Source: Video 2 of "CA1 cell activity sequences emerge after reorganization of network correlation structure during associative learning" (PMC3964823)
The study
The authors train awake, head-fixed mice on trace eyeblink conditioning (a tone, a gap, then an air puff to the eye) in a single session, and record the activity of many CA1 neurons by two-photon calcium imaging during training.

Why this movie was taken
It is a sample of the raw imaging data. Mice are male C57BL/6, 30 to 45 days old. The cortex over the dorsal hippocampus was removed, the calcium indicator Oregon Green BAPTA-1 AM was injected in bulk, and a cranial window was fitted. Grey level is indicator fluorescence (brighter when calcium rises). One field of view, one panel; in the study, cell bodies were imaged in the stratum pyramidale, about 135-150 µm below the hippocampal surface, at 11-16 frames per second depending on the dataset. This movie's exact frame rate, playback speed, scale, mouse, training stage and any stimulus times are not given.

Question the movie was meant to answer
Does fluorescence change over time in individual CA1 cells, and if so, in which cells and when?

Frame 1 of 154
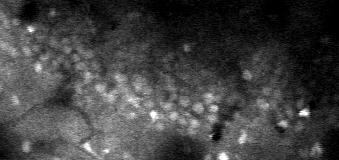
The pyramidal neurons of CA1 lie here as a crowded, curving band of round cell bodies, stratum pyramidale, with diffusely labelled neuropil on either side where dendrites and axons mix. From other work, these neurons receive input mainly from CA3 and entorhinal cortex, while local interneurons hold their firing sparse. When a pyramidal cell spikes, voltage-gated channels admit calcium, which binds Oregon Green BAPTA-1 in the soma; fluorescence rises within tens of milliseconds and decays over hundreds of milliseconds or longer as calcium is buffered and pumped out. Trace conditioning needs the hippocampus because the tone ends before the puff arrives, so the experiment asks which cells become active and when.

At this moment most somata sit at similar, moderate brightness, which suits a largely quiet population, since this dye glows appreciably at resting calcium. A few much brighter, compact or irregular cells, one with a tapering process, are probably astrocytes, interneurons or heavily loaded or damaged cells. One frame cannot separate high calcium from high dye content; only a change within a cell can. The sharply dark gaps are probably blood vessels, which exclude dye, while the dim side of the field probably reflects poorer loading or tissue outside the plane, rather than silent neurons.

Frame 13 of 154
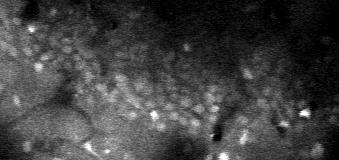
Most CA1 pyramidal cells give no sign of firing yet, but a few separate somata already show calcium transients. The uppermost cell of the short column beside the dark vessel brightens by about a fifth in one step at frame 4, then fades over the rest of the interval. A fast rise and slower fall in one cell fits a brief spike burst, with calcium entering through voltage-gated channels faster than the cell can buffer and extrude it. The cell just below it brightens separately at frame 10 and has returned by frame 13.

Two more somata behave the same way elsewhere: one near the upper end of the layer rises by frame 9 and slowly dims, and one across the vessel rises at frames 10-11. The layer as a whole keeps its position, so these scattered rises, each at its own time, suit separate firing better than a shift of the tissue.

The very bright, irregular cells barely change. That favours high dye content or sustained calcium, although several are so bright at their centres that a further rise could be hidden.

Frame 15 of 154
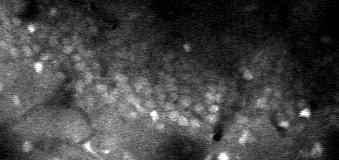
A pyramidal cell near the lower edge of stratum pyramidale, the second-to-last of the row between the very bright soma and the dark vessel, now probably fires: it brightens by about a third in the last step. Its neighbour nearer the very bright soma has only begun to rise, by a smaller amount over both steps, and the last cell of the row stays as bright as before. A single-step rise in one soma is what spike-driven calcium entry would produce, since the dye binds calcium much faster than the cell clears it. Shared input could have reached both neighbours, but one near-coincidence cannot show that.

Other somata rise one step earlier: a small cell at the vessel edge beside the top of the column, one in the middle of the layer, and the bright compact cell at the inner edge of the upper layer, which keeps rising. These cells are far apart and the tissue between them holds still, so a focal shift is unlikely to explain them. No decay can be judged in two steps except in the vessel-edge cell, which already dims.

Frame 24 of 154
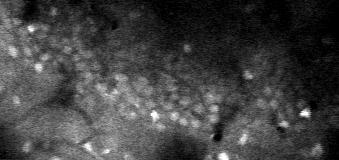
The two pyramidal cells flagged at the lower edge of stratum pyramidale now have clearly different time courses, which strengthens the case for calcium. The one nearer the very bright soma jumps to its peak at frame 16, one step after its partner, and then dims over about eight steps. The partner stays high for those steps, with a second small rise near frame 21, before falling. The last cell of the row declines only slightly. A fast rise with slow decline fits a spike burst followed by calcium buffering and extrusion; the partner's plateau probably needs further spikes. The near-coincident onset allows shared input, but the two cells were not driven identically.

Other cells fire in turn: a soma at the outer side of the upper layer rises at frame 17 and decays, one beside the small dark gap in the upper-middle layer peaks at frame 20, and one at the far upper end brightens from frame 21 without a visible decay yet. These different onsets, in a field whose landmarks stay in place and in focus, argue against brain motion as their main cause.

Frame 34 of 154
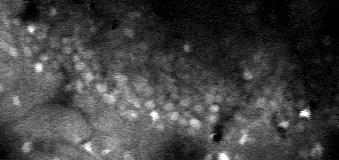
Several CA1 cells fire within a few frames of each other, the busiest stretch so far. The bright, compact cell at the inner edge of the upper layer dims slowly, brightens by about a fifth at frame 32, then stays bright, as the bright cell nearest the layer's upper end holds steady. It also rose at frame 14, so a high baseline does not exclude activity.

Between frames 30 and 34, somata along much of the layer join it: one on the inner edge of the upper-middle layer at frame 30, one beside the very bright soma and one well outside the layer at frame 31, two beside the upper dark gap at frames 31-32, and others of that chain just after. At the lower edge, the last cell of the row jumps at frame 34 while its neighbour fades. The gap seems to narrow because a dim soma lying at its edge lights up, not because the tissue moves. Shared input, or a common change in the animal's state, could recruit such a scattered group. Without stimulus times, none of it can be tied to tone or puff.

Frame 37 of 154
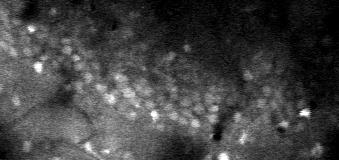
Spike-driven calcium entry continues to spread, and a pyramidal soma in the middle of stratum pyramidale is the clearest new case. It is barely distinct from the labelled tissue until frame 37, when it brightens by about 40% in one step and stands out as a round cell. Its neighbour toward the inner edge, already raised, brightens further over the same two steps. No decay has been seen yet.

At least six somata rise at frames 36-37, spread from the upper end of the layer to the far side of the vessel, including the bright compact inner-edge cell for a second time and a dim soma on the outer side. This is more onsets than in any other two frames so far. Common input or a shift in the animal's arousal could gather them, though nothing in the movie reports either.

The last cell of the lower-edge row, which had just brightened, dims a little over these steps, as expected if calcium is beginning to be buffered and extruded. Tissue landmarks keep their position and focus, so refocusing is a weak explanation for this group.

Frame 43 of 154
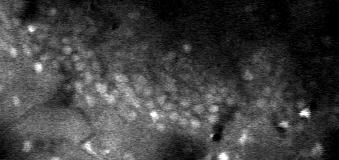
The mid-layer pyramidal cells that had just brightened now supply the missing decay, which strengthens the case for spike-driven calcium. The newly distinct soma loses about half of its rise over six steps, and its neighbour toward the inner edge falls over the same steps. The adjacent soma in the row keeps its brightness, so general dimming is unlikely. Calcium is probably being buffered and pumped out after a burst.

Other members of the recent group decay too: the dim soma on the layer's outer side and the soma across the vessel both fall gradually. The latter's fading makes the vessel's dark profile look longer, so that change reflects the cell and not movement.

Firing has not stopped. At the upper end of the layer, an inner-edge soma brightens at frames 38-39 and begins to dim by the end, while the very bright cell nearby barely changes. Another soma on the inner edge, below the branching dark vessel, jumps in the last step, so its decay is unseen.

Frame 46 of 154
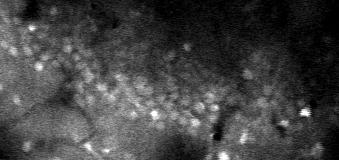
A small group of pyramidal cells between the lower-edge row and the dark vessel now fires, staggered by a step or so. The last cell of that row brightens mainly at frame 45, then eases slightly, so this cell has burst twice. The soma between the row and the top of the vessel-side column stays dim and then brightens by about 30% at frame 46, one step later, while the column's top cell gains little. Shared input arriving at slightly different strengths could explain this order, but one instance cannot show it. The late riser's decay is not yet seen.

The soma just above the column brightens more gradually over the same three steps, by about a fifth, which could reflect a few spikes rather than one burst. A mid-layer soma near the very bright cell also jumps at frame 44.

A small in-plane drift begins here, but it is far less than a cell's width and cannot create rises confined to single somata.

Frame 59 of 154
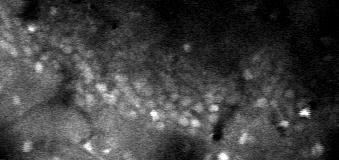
A pyramidal soma in the upper-middle part of stratum pyramidale, beside a small dark gap, now shows one of the movie's most complete transients. It climbs over several steps from frame 49 to a peak at 55, about a quarter above its start, then falls partway back. The gradual climb suggests several spikes in succession, each admitting calcium before buffering and pumps remove the last. Its neighbour toward the inner edge drifts down meanwhile and then jumps at frame 59, which suits a separate burst.

Near the vessel, the column's top cell, quiet for most of the movie so far, brightens by about a fifth at frame 53 and decays over the following steps. The late riser beside it brightens twice more, by frame 52, and is clearly dimmer by the end, supplying the missing decay. The last cell of the lower-edge row dims and then rises again at frame 56. These neighbours peak at different times, so they are not driven as one unit, and no single focal shift would produce this order.

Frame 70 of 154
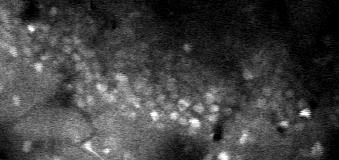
Pyramidal cells between the very bright soma and the dark vessel now fire one after another, giving the movie's strongest evidence so far for cell-specific calcium entry. The soma at the near end of the lower-edge row jumps by about 40% at frame 61, then stays high for many steps and dims only slightly; so long a plateau probably needs repeated spikes. The soma between the row and the column's top brightens abruptly at frame 66 and declines, so this cell bursts repeatedly. The soma just above the column follows at frames 67-68. Then the last cell of the row and a soma farther out in the layer brighten together at frame 70, each by a third or more, decay unseen.

Single-step rises at different times, while the column's top cell changes only modestly, are hard to explain by one focal shift. Different inputs, or local inhibition, could stagger the bursts; this is not evidence for a fixed sequence.

Three somata in the upper and upper-middle layer also rise at frames 64-65 and begin to decay, so the activity is not limited to the lower edge.

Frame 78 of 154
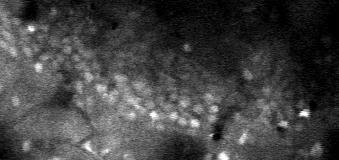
The two pyramidal cells that last rose together now begin to recover, and the nearest cell of the lower-edge row fires again. The last cell of the row dims for a few steps, brightens again at frame 76 and then eases; the soma farther out in the layer falls unevenly and by the end keeps most of its rise. Their calcium loads therefore drain slowly, and the last cell's extra rise suggests renewed spiking. The cell nearest the very bright soma then steps up at frame 73, stays bright for several steps and fades. Its neighbour in the row brightens only at frame 77, during that fade. This again favours separately timed spike bursts over one shared event.

At frames 72-73, two somata beside the upper dark gap also brighten and then dim, and at frames 75-76 two mid-layer somata follow. Their rises are abrupt, their falls slow, and the vessels and static bright cells stay in place, so these are better read as firing than as brain motion.

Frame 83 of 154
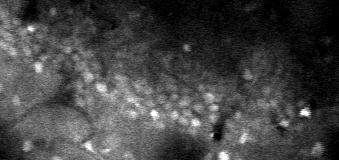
The pyramidal soma just above the vessel-side column fires again, while nearby lower-edge cells are mostly recovering. It brightens by about 15% at frame 80 and then stays bright. The column's top cell fluctuates without a matching step, so the gain is not shared along the column. A spike burst, perhaps followed by further spikes that offset clearance, would fit the rise and plateau; no decay is seen yet.

A soma bordering the vessel's upper extension brightens at the same frame and stays up, and another just across the vessel rises by frame 83. Lit somata on its border make the vessel look shorter or longer without any movement. The simultaneous onset above the column and beside the vessel allows shared input.

The last cell of the lower-edge row dims gradually and then rises slightly in the final step. One brief true movement does occur, at frame 82, when even the static bright cells lose sharpness for a single frame, so changes confined to that frame should not be read as calcium.

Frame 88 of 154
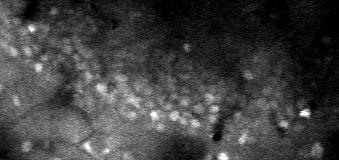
The pyramidal cell at the near end of the lower-edge row fires again, as the last cell of that row keeps recovering. The near cell fades, then brightens by about 14% in the final step while its immediate neighbour changes little. Renewed spiking would admit calcium this quickly, but no decay is visible yet. The last cell dims, extending the slow fall expected as calcium is buffered and pumped out.

The soma above the vessel-side column loses its plateau over three steps, then recovers in one step at frame 87, whereas the column's top cell stays bright. A decline over several frames followed by a one-frame rise fits calcium clearance and another small burst, though this cell is less clear than those in the row.

Two somata toward the upper end of the layer brighten a step apart, at frames 85 and 86, and stay bright. One gains about a sixth in a single step. Shared input is possible, and a coincidence equally so; the surrounding tissue stays in focus, so refocusing is less likely.

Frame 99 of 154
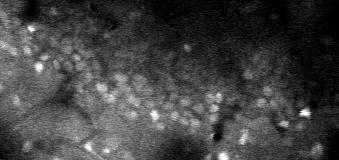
The near-end cell of the lower-edge row now supplies the decay missing after its last sharp rise, fading over about ten steps as calcium is buffered and pumped out. The last cell of the row also keeps dimming, while the background tissue holds steady.

Beside the upper dark gap, the bright compact inner-edge cell dips, then climbs over several steps from frame 94 to 99. Its small neighbour is dim until frame 97 and then brightens by about a quarter. In the upper-middle layer an inner-edge soma rises at frame 96. These cells rise at different times, so they are better explained by loosely grouped firing than by the plane coming into focus; the gap itself does not change.

In the last step a small soma at the vessel edge, next to the cell above the column, brightens by half while the column's top cell changes little. This is not the soma between the row and the column, which stays dim; the vessel-edge cell also fired at frame 14, and has been quiet since. No decay is seen yet.

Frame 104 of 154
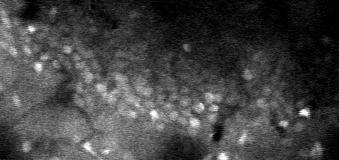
The last pyramidal cell of the lower-edge row fires again, and the soma between the row and the column's top follows one step later. The row cell is flat until frame 103, then brightens by about a quarter over two steps. The other soma stays dim until frame 104, when it jumps by more than 40%, while the very bright soma and the column's top cell change much less. The same two cells rose in the same order, one step apart, at frames 45-46, so the repeat makes shared input or a connection more plausible, although two coincidences cannot establish it. The soma that rose with the row cell at frame 70 is a different one, and it stays quiet here. Neither new decay is seen yet.

At the upper end of the layer, an outer-side soma brightens in the first step and then dims slightly, as a close neighbour continues to decay from its own rise. Separate bursts explain both.

The small soma at the vessel edge, which had just fired, fades over these steps as calcium clearance predicts.

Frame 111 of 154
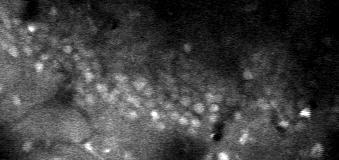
The second-to-last pyramidal cell of the lower-edge row fires as the last cell recovers from its burst. The last cell dims over several steps, supplying its missing decay as calcium is buffered and extruded. Its neighbour stays diffuse and moderate until frame 109, then brightens by about a third in one step to a round soma and remains bright, so its own decay is unseen. Opposite changes in adjacent cells suit separately timed spike bursts better than one shared rise.

The soma between the row and the column's top dims and brightens again at that same frame, then eases. A soma across the vessel rises at frame 109 too and then begins to fall. Three cells starting together in one frame could share input; the tissue around them keeps its position and focus, so a shift of the plane is a weaker explanation. The soma above the column fades gradually, in keeping with calcium clearance.

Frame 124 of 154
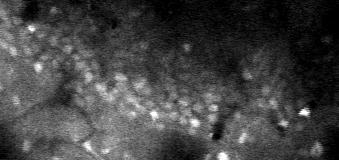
Pyramidal cells in different parts of the layer fire in turn. A soma on the outer side of mid-stratum pyramidale jumps by about 40% at frame 117, then falls by more than half over the next seven steps. That fast rise and slower fall, with a time constant near eight frames, suit a spike burst followed by calcium buffering and extrusion. A soma just inside the lower-edge row brightens at frame 119.

At frame 121 the last cell of the row brightens sharply again, by about a third, and eases only slightly by the end. The soma farther out in the layer that rose with it at frame 70 rises in the same frame. That pair has now started together twice, while their nearer neighbours did not, which makes shared input more plausible without proving it. The row neighbour that had just fired fades over the interval, supplying its missing decay, and the soma between the row and the column's top fades too. Alternation within the row, alongside synchrony with a more distant cell, shows that distance alone does not decide which cells fire together.

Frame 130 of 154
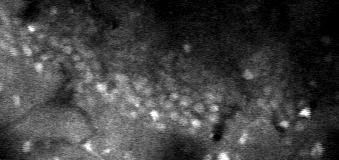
The last pyramidal cell of the lower-edge row is clearing calcium after its latest burst, without a convincing new spike. It stays well defined but dims gradually, continuing the slow phase expected as calcium is buffered and pumped out. The soma that had risen with it brightens once more at frame 126 before fading, so the partners do not stay locked together.

Toward the upper end of the layer, a soma on the inner side brightens by about a quarter over the last two steps into a distinct round profile, as its neighbour nearer the neuropil continues to fade. Spiking in one cell during the other's decay would explain this; no decay is seen yet in the riser. In the upper-middle layer, the soma beside the small dark gap climbs again to a peak near frame 128, as slowly as in its earlier transient.

Several mid-layer somata that rose at frame 124 fall over these steps, which fits clearance, since the vessels and static bright cells keep their position and focus.

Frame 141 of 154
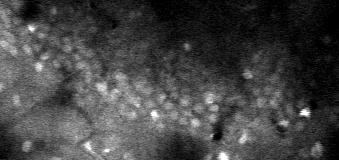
A cluster of cells across the dark vessel fires within a few frames, while the last cell of the lower-edge row continues to clear calcium. Two neighbouring somata there, quiet until now, rise at frames 131-134, one by more than half, and others close by follow at frames 135 and 137. Each then dims over several steps, so what looks like a bright patch resolving into separate cells is a set of overlapping transients. Their closeness in time and place makes shared input plausible.

Within the main layer, a mid-layer soma between the very bright cell and the outer side brightens by about half at frame 137 and decays, and a soma at the upper end rises a step later.

The soma above the vessel-side column brightens over frames 136-141, reaching its highest level of the interval in the final step, while the column's top cell eases slightly. A gain restricted to one cell fits spike-driven calcium entry, and its stepwise form could reflect successive spikes before clearance catches up; no decay is seen yet.

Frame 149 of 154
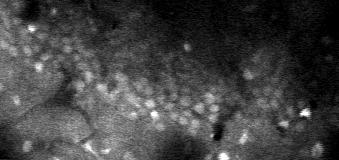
A pyramidal soma immediately beside the very bright cell, on its outer side, gives the clearest new sign of spike-driven calcium entry. It is barely separable from the labelled tissue until it brightens by more than 40% over frames 147-148, then stays bright but slightly reduced. The very bright cell keeps a similar level, so the gain is local, though a decay is not yet seen.

The soma between the row and the column's top rises earlier, at frame 143, and stays bright, while the second-to-last cell of the lower-edge row climbs from frame 145. Such staggering again suits separate bursts. The last cell of the row dims toward its baseline. The soma above the column stays high but fluctuates by a tenth or so, which could reflect continued spiking.

A soma just inside the last cell rises over frames 141-144 and then slowly falls, and a soma across the vessel jumps at frame 143 and decays. Two somata beside the upper dark gap brighten at frame 142, and one of them again at frame 149. These have the shape of transients and the gap does not move, so they too probably fired.

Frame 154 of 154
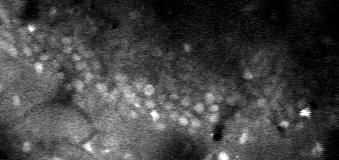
The pyramidal cell immediately beside the very bright soma now supplies its missing decay, dimming over several steps as calcium is buffered and pumped out, while the very bright soma stays nearly steady. The second-to-last cell of the lower-edge row brightens by about a third over frames 151-152 and then eases, while the last cell beside it stays near baseline. This again fits separately timed bursts. The soma above the vessel-side column peaks briefly at frame 150, then fades.

In the final step a soma on the outer side of mid-stratum pyramidale jumps by more than a third to a bright, round profile, and the mid-layer soma that fired at frame 37 brightens with it. Spiking is the likely cause, since tissue landmarks do not change, but the movie ends before any decay.

Overall, fluorescence does change in individual cells, all along the layer and not only at its lower edge, with fast rises and slower falls at different times in different cells. Without stimulus times, none can be linked to tone, puff or learning.

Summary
CA1 pyramidal cells receive mainly CA3 and entorhinal input, while local interneurons keep their firing sparse. Spikes open voltage-gated calcium channels; Oregon Green BAPTA-1 reports the rapid calcium entry, then the slower fall as calcium is buffered and pumped out. Times are frame numbers, because the frame rate is unknown.

Most somata sat near baseline at any moment, while individual cells all along stratum pyramidale brightened abruptly and faded. A typical event rose in one frame, by roughly 40% in the clearest cells, and lost half its height in six or seven. In the lower-edge row, the near and second-to-last cells rose at frames 15-16; the last cell rose at 34, 45, 70, 103 and 121; the near cell rose again at 61, 73 and 88, and the second-to-last at 109 and 151. The busiest stretch was frames 30-38, when somata from the upper end of the layer to the far side of the vessel rose. A cluster across the vessel fired at 131-137. Late events appeared beside the very bright soma (147, fading by 154) and on the layer's outer side (154, decay unseen). The tissue stayed in place apart from one brief movement at frame 82.

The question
Yes, as far as one short sample allows. Fluorescence changes over time in individual CA1 cells, in at least several dozen somata. Fast rises far outnumbered equally fast falls (142 against 24), and none occurred at positions without active cells. Vessels and static bright cells kept their position to a fraction of a cell and their focus, so brain motion is not the main cause, although small axial shifts cannot be excluded.

"Which cells" is answered by position, not by type. "When" can be given only by frame, with no link to tone, puff or learning.

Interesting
1. Onsets gathered at frames 30-38: 22 where about nine would be expected from even spacing. This could be shared input, a population burst, a change in arousal or a stimulus. I am moderately sure of the grouping, found by looking through the data, and unsure of the cause. Stimulus times, eyelid and movement records, and many repeats would decide.

2. The last row cell and a soma farther out in the layer started together twice (70 and 121). The same row cell preceded the soma between the row and the vessel-side column by one frame, also twice (45-46 and 103-104). Adjacent row cells often alternated instead. Shared inputs are plausible, but two coincidences each are weak evidence. Longer recordings tested against time-shuffled traces, then paired patch recordings, could test this.

3. The very bright cells differed: the soma beside the row stayed nearly steady, whereas the compact inner-edge cell rose at 14, 32, 37 and 94-99. The steady ones could be astrocytes, interneurons or overloaded neurons. The steadiness is partly uninformative, because the soma's centre reaches the top of the grey scale. Sulforhodamine 101, interneuron reporter mice and lower detector gain would separate these.

